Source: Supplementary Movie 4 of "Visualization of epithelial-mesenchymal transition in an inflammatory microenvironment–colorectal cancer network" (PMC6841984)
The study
The authors build a fluorescent reporter meant to follow epithelial-mesenchymal transition (EMT) in living human colorectal cancer cells, and test it with inflammatory cytokines, growth factors and macrophages. The reporter (VRV3) is stably transfected and places red fluorescent protein (RFP) under the promoter and 3′-UTR of the mesenchymal gene vimentin.

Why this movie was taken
It is the no-cytokine control for the RKO-VRV3 line; companion movies show the same line given TNF-α or IL-1β. Single panel, 512 × 512 pixels: a greyscale transmitted-light image of the cells with RFP overlaid in red. Time-lapse on an FV10i confocal laser scanning microscope, described as covering 48 h; the file has 48 frames, so about 1 h per frame is likely but not stated. No clock or scale bar is visible in the first and last frames.

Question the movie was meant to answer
Without added cytokine, what do the shape, cell-cell contacts and red reporter signal of RKO-VRV3 cells do over 48 h?

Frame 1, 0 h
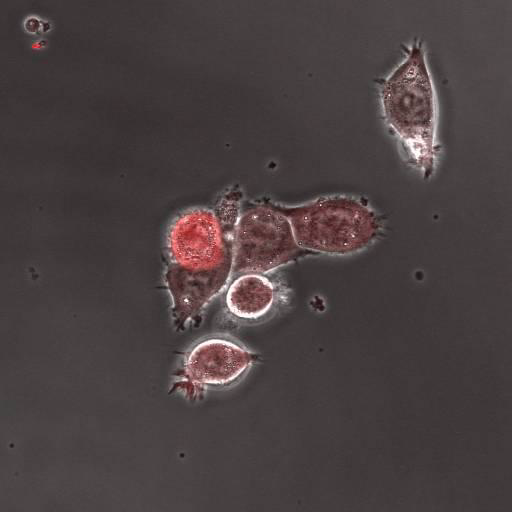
RKO cells are poorly differentiated human colon carcinoma cells, reported elsewhere to have weak E-cadherin adhesion, so even unstimulated they tend to make loose groups rather than a tight epithelial sheet. In EMT, cells loosen their junctions, elongate, become motile and make vimentin, an intermediate filament protein. In this line the vimentin promoter drives RFP transcription, and the 3′-UTR adds control over mRNA stability and translation, for example by microRNAs. RFP reports this regulation rather than vimentin filaments, and because RFP is usually long-lived, it would show a shutdown late. With no cytokine added, the movie tests how far shape, contacts and reporter drift on their own.

At the start the cells are sparse and already varied. Several form a loose cluster with distinct borders between neighbours, while a spindle-shaped cell lies alone, its spiky tips probably filopodia or retraction fibres. A round, bright-edged cell beside the cluster is weakly spread, perhaps entering mitosis or poorly attached. One cell in the cluster has strong RFP through its body, yet is compact and touching neighbours; the lone spindle cell is dim. Reporter level and mesenchymal shape are therefore not coupled here. The bright cell may have higher vimentin-promoter activity or simply more reporter copies.

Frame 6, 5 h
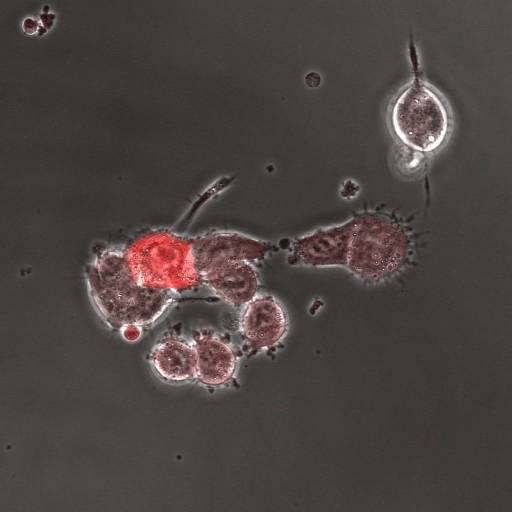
The cells spread over the first 2-3 h and then begin dividing, so most of the shape change here follows attachment and the cell cycle rather than EMT. The lower cell flattens into a spiky, angular form, is pinched in cytokinesis at 4 h, and is a touching pair at 5 h. The spindle-like cell at the cluster's right edge rounds at 3 h, leaving retraction fibres, divides by 4 h, and its daughters are respreading at 5 h. In HeLa cells such fibres help orient the spindle (PMC4910015); both divisions here run roughly along the mother's long axis. The lone spindle cell has now rounded between two fibres, probably entering mitosis, so its elongation was reversible.

The round cell beside the cluster respread first, so at the start it was weakly attached or had recently divided. It rounds again at 4 h, and by 5 h a much smaller round cell and a small nucleated neighbour lie there, so it has probably divided as well, making three divisions close together.

RFP stays strong in the same cell while neighbours shift around it, and the new daughters stay far dimmer.

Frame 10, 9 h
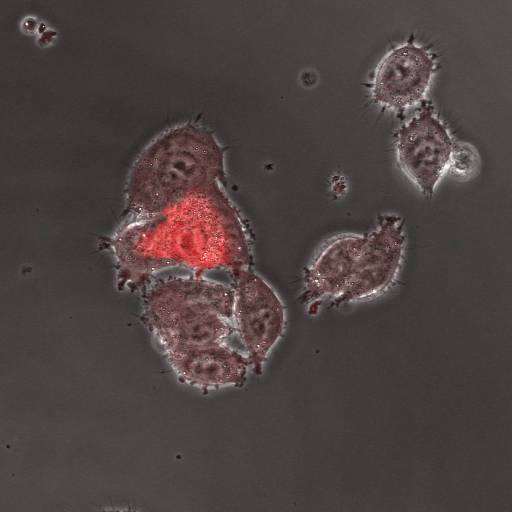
Division finishes and the daughters respread, so the cells settle back into loose contact without a lasting shift to mesenchymal shape. The isolated rounded cell was indeed in mitosis: by 6 h it is two daughters lying end to end along the line of the old retraction fibres. They start elongated, then shorten and broaden by 9 h, still meeting at spiky tips. Daughters commonly respread along such fibres, so this spindle shape is probably a cell-cycle phase rather than EMT.

The cluster's lower daughters flatten and join neighbours by 7 h. Contacts stay fluid: cells slide past and partly over one another, and a gap opens at 8 h that the RFP-bright cell bridges with a thin strand at 9 h, consistent with weak adhesion. That cell stretches, curves at the cluster's edge, then moves back inside as a triangle, staying bright throughout. No dim cell clearly switches on, so motility and reshaping proceed without visible reporter induction.

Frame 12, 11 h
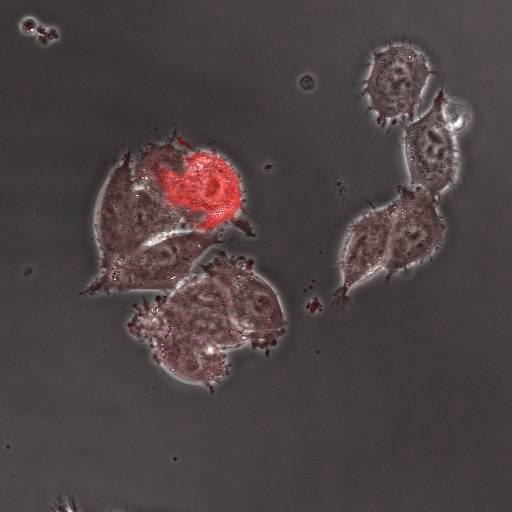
Contacts break and re-form as the cells migrate, so the RKO groups rearrange rather than scatter. In the main cluster, the RFP-bright cell climbs along its upper dim neighbour, which shifts down and to the far side until the two have nearly swapped places. The gaps beneath and among the lower cells close by 10 h, and those lower cells stay joined at 11 h, but the upper group has by then pulled partly away. A dim, pointed process shows beside the bright cell, either a retracting tail or the tip of a neighbour hidden by it. Such quick neighbour exchange probably reflects cell traction exceeding weak adhesions, without requiring EMT.

The compact pair to the right travels together, keeping its shared border, and reaches the lower daughter of the neighbouring division by 10 h. By 11 h it trails a tapered rear, as expected when back-end adhesions release late.

The bright cell's RFP holds through its changes of shape, and the moving dim cells stay dim, again separating motility from reporter level.

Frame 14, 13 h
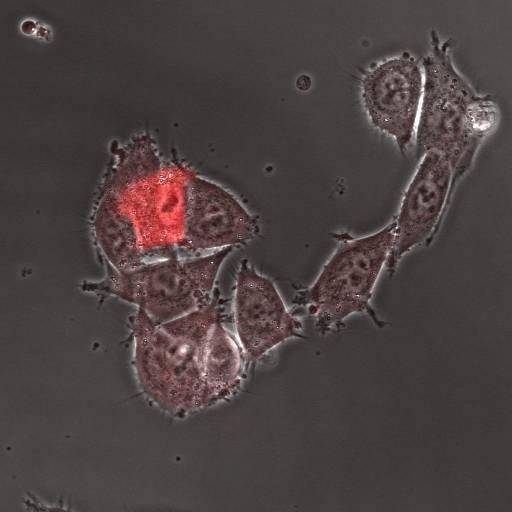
The RKO cells keep trading contacts, so the two groups almost meet while the main cluster reshuffles. The lower group's outer daughter pulls free by 12 h as a spiky, separate cell, then spreads and settles back along its former neighbours by 13 h. The remaining lower cells rejoin the upper group. The travelling pair uncouples from side by side to end to end, stretching into a chain whose front tip nearly reaches the freed cell. Traction on narrow end-to-end contacts probably elongates these cells, so a spindle outline again need not mean EMT.

The dim pointed process beside the RFP-bright cell was probably the tip of a neighbour largely hidden by it: that cell's body and nucleus emerge at 12 h and spread by 13 h. The bright cell meanwhile moves inward and becomes blocky, with a straight shared border, showing that strong reporter expression still permits close packing. Its RFP persists, and no elongating dim cell clearly switches on.

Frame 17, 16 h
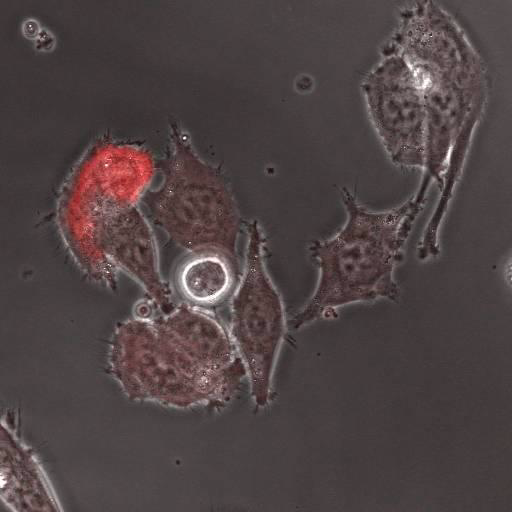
The upper cluster opens up as its cells pull on one another, and one cell rounds in under an hour. At 15 h a flat, dim cell lies beneath the right-hand neighbour of the RFP-bright cell; by 16 h a sphere with a bright edge sits there, probably that cell entering mitosis. No chromosome plate is resolved, so detachment or death remains possible.

The RFP-bright cell curls around a dim neighbour and reaches the cluster's outer edge as a broad crescent, while gaps open along its former straight border. One outer dim cell is no longer distinguishable and may lie beneath it. The lower group draws away by 15 h, then packs into a compact patch, so separation does not mean scattering.

The freed cell narrows to a spindle. In the chain, the rear cell joins the upper pair, leaving long processes, while the front cell becomes star-shaped, still tethered behind, suggesting tension. These reshaping cells stay dim, so neither spindle nor star shape brings visible reporter induction.

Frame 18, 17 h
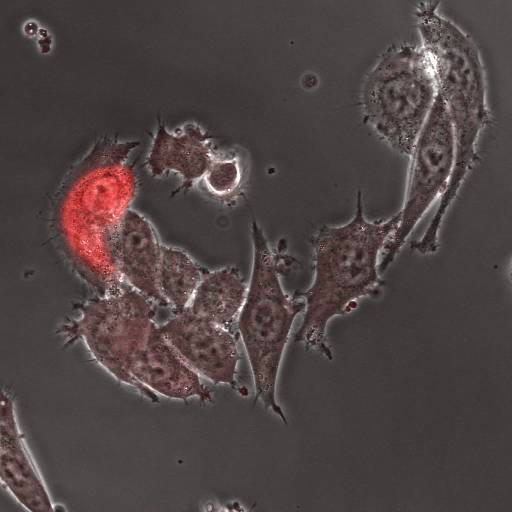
The sphere was most likely a cell in mitosis: where it sat, two small, dim cells now lie side by side with a bright shared border, already flattening, so detachment or death looks unlikely. The large, flat right-hand neighbour of the RFP-bright cell is gone from its place, replaced by a smaller pair, one spiky and respreading, the other still round. This cell probably also rounded and divided between frames, though contraction or injury cannot be excluded. The pair lies apart from the cluster, so division itself may have broken those contacts.

The lower patch reopens into distinct cells that join the bright cell and the new daughters, while the spindle cell touches the star-shaped one: contacts are lost and regained within an hour. In the distant group, the rear cell wedges between its neighbours. A dim, spiky margin now emerges around the RFP-bright crescent, probably the hidden outer neighbour, though thin lamella is possible. RFP persists there; neither new pair lights up.

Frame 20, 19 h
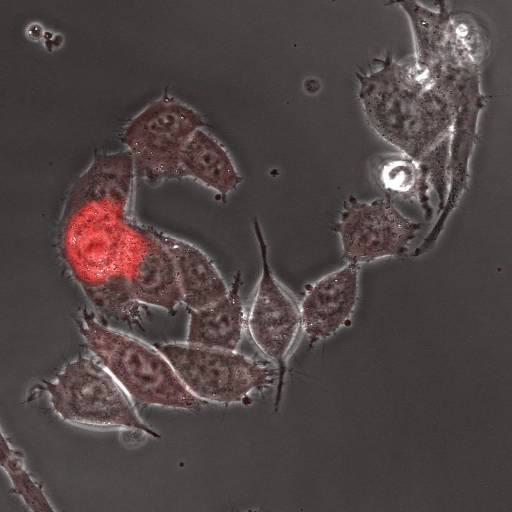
The RKO cells add to their number by division while staying loosely joined. The uneven pair becomes two similar rounded cells by 18 h, which flatten with clear nuclei by 19 h and touch the cluster again, supporting mitosis and showing that contacts lost around division can return quickly. The star-shaped cell is replaced by two smaller cells, joined at a narrow contact by 19 h; it probably divided between frames.

The RFP-bright crescent shortens and extends a lobe onto its inner neighbour. A dim cell with a nucleus is exposed along its outer side, so the spiky margin was a hidden cell rather than lamella. In the lower group, one cell narrows beside its elongated neighbour, then respreads with a tapered tail, consistent with crawling past it. The spindle cell's body shortens between two thin processes, possibly the start of mitotic rounding.

In the distant group, a small, very bright sphere could be a rounding cell, a dying cell or a fragment.

Reporter levels have diverged. The undivided bright cell now covers about twice its starting area with no loss of intensity, so its total RFP has roughly doubled, suggesting continued synthesis, though flattening may contribute. The weakly labelled cells average about 40% less signal than at 0 h while their area has more than doubled, which fits dilution by growth, division and spreading rather than induction.

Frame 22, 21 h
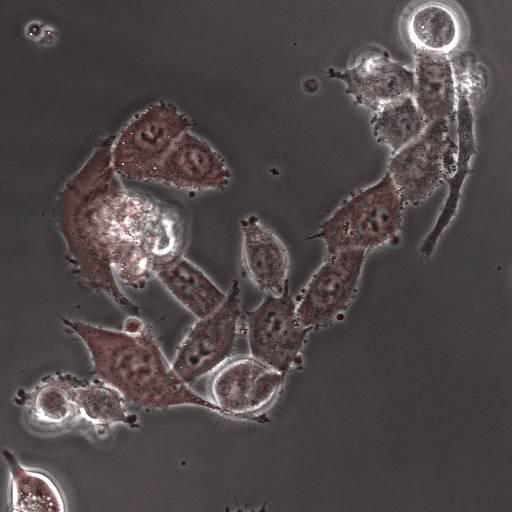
The brightest reporter cell most likely dies, while its neighbours go through a burst of divisions. At 20 h it is still spread, with RFP through its body; by 21 h only a granular, blebbing mass remains, with nearly no RFP. Long-lived RFP could not fade this fast by promoter shut-off, so a ruptured membrane probably let the soluble protein leak out. Neighbours show no matching gain. This is not evidence of lower vimentin transcription, and the trigger is unknown. One right-hand neighbour is no longer distinguishable and may be hidden or also dying.

A second cell probably dies at the field's edge: elongated until 19 h, it is granular and blebbing at 20 h and a bright-edged, vacuolated body at 21 h. That body keeps its modest RFP, so the two cells may be dying differently.

The shortened spindle cell did divide: its daughters lie end to end along its old processes. The lower group's outer cell becomes a rounded pair, and its far-end cell rounds, probably for mitosis. In the distant group, the large flat cell rounds, then two smaller cells replace it, and another cell rounds into a large sphere by 21 h. The earlier very bright sphere there was probably a rounded living cell, since a spiky, respreading cell occupies its place at 20 h.

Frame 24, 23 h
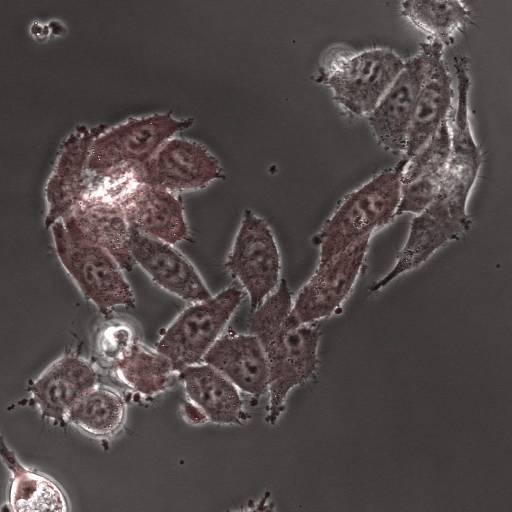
The cluster closes around its dead cell while mitosis continues nearby. The granular remains shrink to a dense patch ringed by living cells; in other epithelia neighbours close over and sometimes engulf such corpses, but uptake is not resolved here. A rounded cell emerges beside the remains at 22 h and spreads by 23 h, so the missing right-hand neighbour was probably hidden, although a new daughter is possible. Two cells now occupy the outer crescent's place; its rounded edge at 22 h hints at division.

The far-end rounded cell was indeed mitotic: by 22 h two flat daughters share a straight border. The rounded pair respreads more slowly. The large lower cell, still broad at 22 h, becomes a compact body beside a bright, blebbing sphere by 23 h, either dividing or dying.

In the distant group, the sphere flattens and the thin spindle broadens, again reversibly. Cluster cells carry modest RFP, more than the distant group, but none clearly switches on.

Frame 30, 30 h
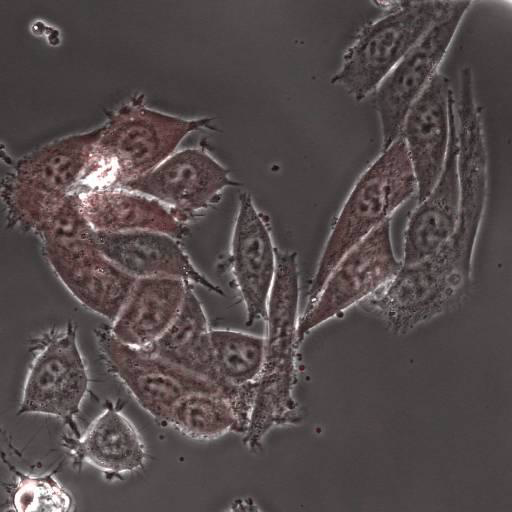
The mitotic burst subsides, and the RKO cells now spread and join, so cohesion grows without cytokine rather than drifting toward scatter. The compact cell and its blebbing sphere were most likely dividing: two flat, nucleated cells with modest RFP lie there by 25 h and remain through 30 h. The rounded pair flattens more slowly, one daughter staying round until 28 h. After touching the lower group, both lie apart from it by 30 h, angular and spiky, so spreading need not mean joining.

The cluster's lower arm advances, and by 28 h the gap to the lower group has closed into one curved sheet. Some borders there still overlap, probably reflecting weak contact inhibition. The dead cell's remains condense further, still ringed by neighbours.

The chain pair slides from end to end to side by side, and the distant cells stay elongated, yet the latter remain the dimmest. One dim cell wedged among brighter ones also stays dim, so contact brings no visible reporter induction; the differences probably persist within each cell or its lineage.

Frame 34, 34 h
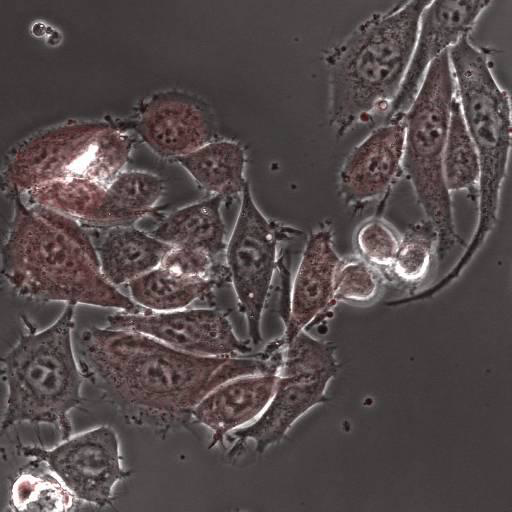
A second wave of mitosis breaks up the sheet formed by 28 h, so that gain in cohesion was temporary. By 32 h three neighbouring cluster cells have rounded: the top cell is a single sphere, while the dim right-hand cell and the dim wedged cell are already pairs. The link to the lower group opens in the same hour, probably because rounding cells withdraw their adhesions. The new cells flatten and regain contacts by 34 h.

In the chain, one cell rounds between two fibres at 33 h; by 34 h two spread cells lie at opposite ends of that axis, probably its daughters. Three rounded cells between them suggest further divisions, though parentage is unresolved.

The lower isolated cell rounds at 31 h and respreads by 34 h with no second daughter visible, so failed division or temporary detachment is possible.

The wedged cell's probable daughters stay dim, while RFP-positive cells keep RFP through rounding, which fits reporter level being inherited. The level is not fixed, however: an already labelled cell bordering the dead cell's remains brightens by roughly a quarter to a third from 30 to 34 h. Ongoing synthesis, thickening as it narrows, overlap with a neighbour or uptake of labelled debris could each contribute, and it stays far below the lost cell.

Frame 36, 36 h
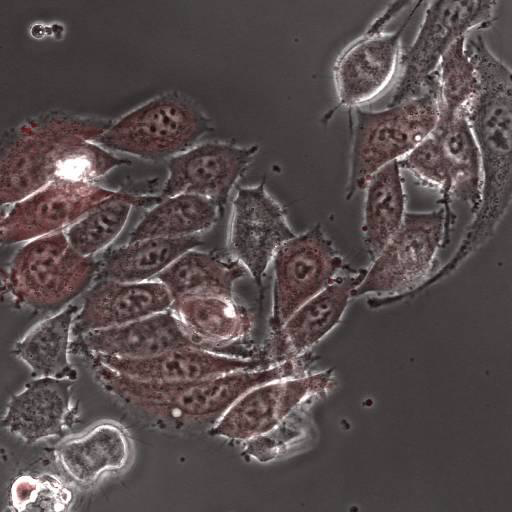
The second mitotic wave continues at the edges while earlier daughters respread, so the sheet rebuilds its contacts even as other cells let go. Both isolated lower sisters divide: one, rounded with a chromosome-like bar at 35 h, is two dim cells by 36 h, and the other is then pinched by a cleavage furrow. They arose together about 15 h ago, so their cycles are still closely matched. This makes the lower cell's rounding at 31 h more likely temporary detachment than failed mitosis.

The chain's three rounded cells flatten by 35 h: one lies alongside its probable sister, two join the distant group, and by 36 h a narrow contact links the groups. The large distant cell rounds between fibres within the last hour, probably for mitosis.

The gap to the lower group closes again, with one RFP-positive cell lying over its neighbours. An outer dim cell becomes a faint veil, perhaps slipping beneath its neighbour or moving during the scan; death is possible. Dividing dim cells stay dim.

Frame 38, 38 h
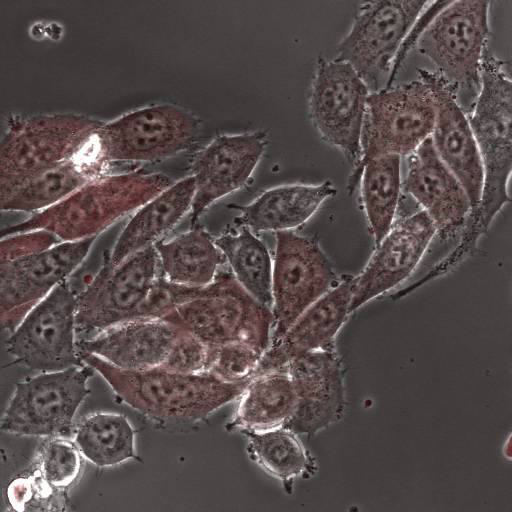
The second mitotic wave now ends mostly in respreading, and contacts recover quickly. The cell with the cleavage furrow becomes two separate round daughters by 37 h; one is flat and angular by 38 h, while the other stays round. The earlier sister pair flattens and borders the cluster. The distant rounded cell was indeed mitotic, since two spiky cells replace it by 37 h and then spread. The dim, pointed cell between groups is also replaced by two small cells, spindle-shaped by 38 h, again probably a phase after division rather than EMT.

The outer cell's faint veil gives way to two small, spiky, living cells, so it was probably dividing and death is unlikely. Beside them an RFP-positive cell rounds at 37 h, then partly flattens.

The RFP-positive cell that lay over its neighbours spreads into the sheet. On the far side a dim cell slides across another RFP-positive cell, leaving RFP visible on both sides, so apparent loss there reflects overlap. New daughters of dim cells stay dim, and no cell clearly switches on.

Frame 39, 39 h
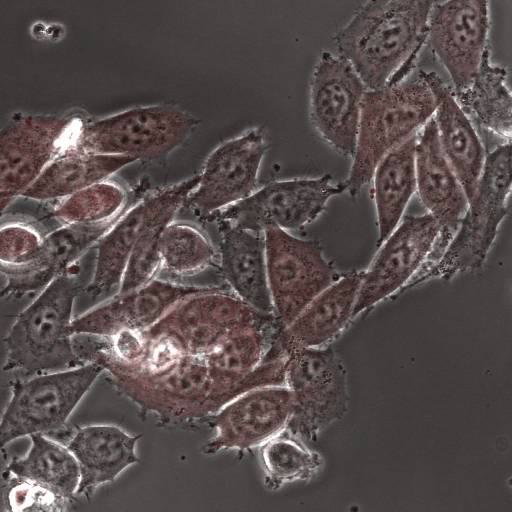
Three RFP-positive cells round up within the hour, probably entering mitosis, so division has not subsided as it seemed at 38 h. The brightest of them pulls in its long tapered ends to become a compact oval, the cell near its lower tail becomes a bright-edged sphere, and a modestly labelled polygonal cell also rounds. No chromosome plate or furrow is resolved, so temporary detachment remains possible. RFP per unit area does not rise in the first two despite their smaller outlines, so rounding brings no sign of promoter induction; a thin optical section would miss RFP held above or below it, so a loss cannot be read either.

The slow lower sister finally flattens and rejoins its twin along a curved border. Elsewhere, two cells slide into parallel spindles.

In the cluster's crowded centre, RFP-positive cells form a broad overlapping patch with several nuclei. The dim cell there is no longer distinguishable and small bright-edged bodies lie nearby: it may be covered, dividing or dying. Dim neighbours show no clear reporter switch-on.

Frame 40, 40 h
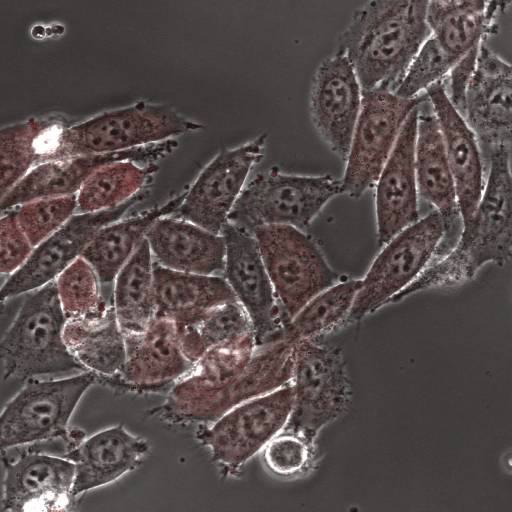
Most of the cells that rounded at 39 h respread within the hour, and at least one has probably divided. Where the brightest oval and the sphere were, three nucleated RFP-positive cells now lie in a row, two sharing a straight border as new sisters often do; exact parentage is unresolved. The polygonal cell, however, flattens again with no second daughter visible, so its rounding was probably brief detachment or the end of an earlier division, correcting my entry-to-mitosis reading. Contacts around it close almost at once.

The crowded centre breaks up into smaller RFP-positive cells, and two dim cells appear at its margins. The broad patch may have been overlapping cells pulling apart or a multinucleate cell dividing; the missing dim cell was probably covered or dividing rather than dead. A compact RFP-positive cell and a small round body also appear nearby, of uncertain origin.

The dim cell at the cluster's lower edge becomes a full sphere, probably for mitosis. Daughters of bright cells stay bright and the newly exposed dim cells stay dim, again fitting inherited reporter level.

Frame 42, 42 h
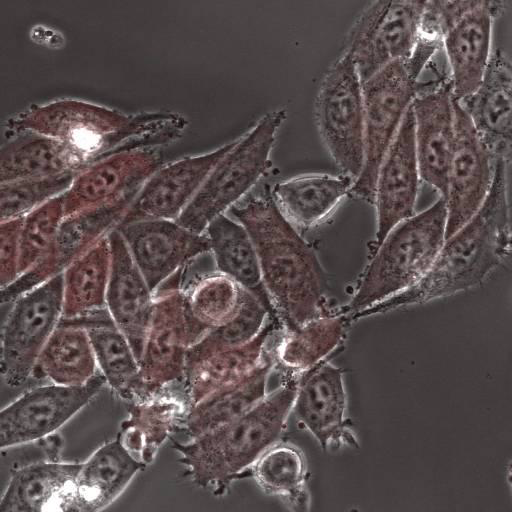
Daughters from the recent divisions finish spreading while other cells round or pull back, so the sheet mends in one place and opens in another. The compact RFP-positive cell and the small round body of uncertain origin at 40 h are now two flat, nucleated, labelled cells, probably sisters. The dim cells at the crowded centre's margins also flatten and stay dim.

A small bright-edged, labelled sphere in the centre at 41 h is broader at 42 h beside a fresh gap, fitting a daughter respreading or a cell still rounding. The labelled spindle linking the groups has probably shortened into a bright-edged oval, and the dim bridging cell contracts, keeping contact mainly with the distant group. The lower-edge sphere remains round without a furrow, slower than most earlier divisions, so mitotic delay or weak attachment is possible. A granular, blebbing, RFP-positive mass appears at the cluster's lower edge, dividing or dying.

At the field's edge, the bright remains of the cell that died about 20 h earlier now lie within the outlines of two dim sisters as scattered fragments, and their labelled core is no longer visible. Uptake by these neighbours is likely, but they may only have spread over the debris.

The brightest cell elongates over a dim neighbour; their differing RFP levels persist despite contact and movement.

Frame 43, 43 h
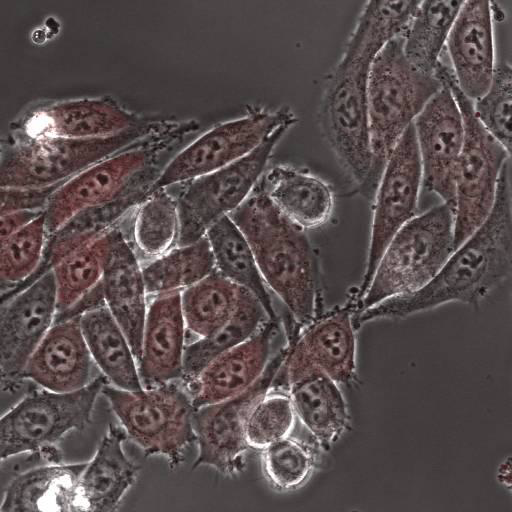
Most of the cells that had contracted at 42 h recover within the hour, so the sheet closes again while a few dim cells round at its edges and interior. The granular RFP-positive mass at the lower edge is now a flat, spiky cell with a clear nucleus, so it was alive and respreading. The labelled oval between the groups likewise flattens as one visible cell. The central sphere also gives way to a flat, labelled cell and its gap closes; with no clear second daughter, brief detachment or the end of a division fits better than entry into mitosis.

The slow lower-edge sphere has probably divided after about 3 h, since two similar dim, round cells now abut there. The dim bridging cell rounds and leaves the distant group, trailing a thin fibre, and a dim polygonal cell inside the cluster probably becomes the new bright-edged oval; both may be entering mitosis.

Respread cells keep their RFP and the rounding cells stay dim, so there is still no visible reporter induction.

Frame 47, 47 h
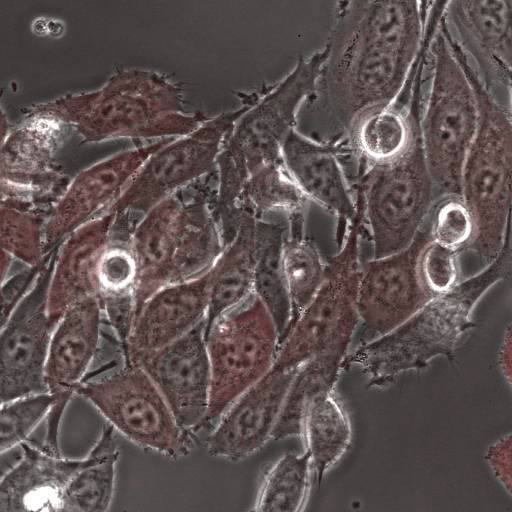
The two RKO groups merge without cytokine. The labelled cell between them meets the distant group, and by 46 h their borders form one loose sheet. In the last hour four small, bright-edged spheres appear and gaps reopen. Two touch, probably new sisters; another keeps tails within a narrow dim strip. Mitosis is likely, though detachment or death is possible.

The slow lower sphere's probable daughters flatten in turn, the second ending as a spindle. The bridging cell respreads by 44 h with no clear second daughter, so brief detachment now seems likelier than the mitosis suggested at 43 h.

The compact, bright remains of the cell lost at 21 h, carried along at the upper edge of the cluster until 45 h, give way at 46 h to a granular, RFP-speckled mass bulging outward there. Two small cells lie beneath it, where one large granular cell lay before, so a cell carrying the remains may have rounded and divided; a new death is also possible. By 47 h a broad granular mound replaces them, and the labelled cell above spreads a spiky margin.

Distant cells carry modest RFP, unlike at 30 h. Some arrived with the labelled chain daughters that joined by 36 h, but a slight rise in the resident cells is also possible. Strong and dim cells still coexist, and a strongly labelled cell has entered at the field's edge.

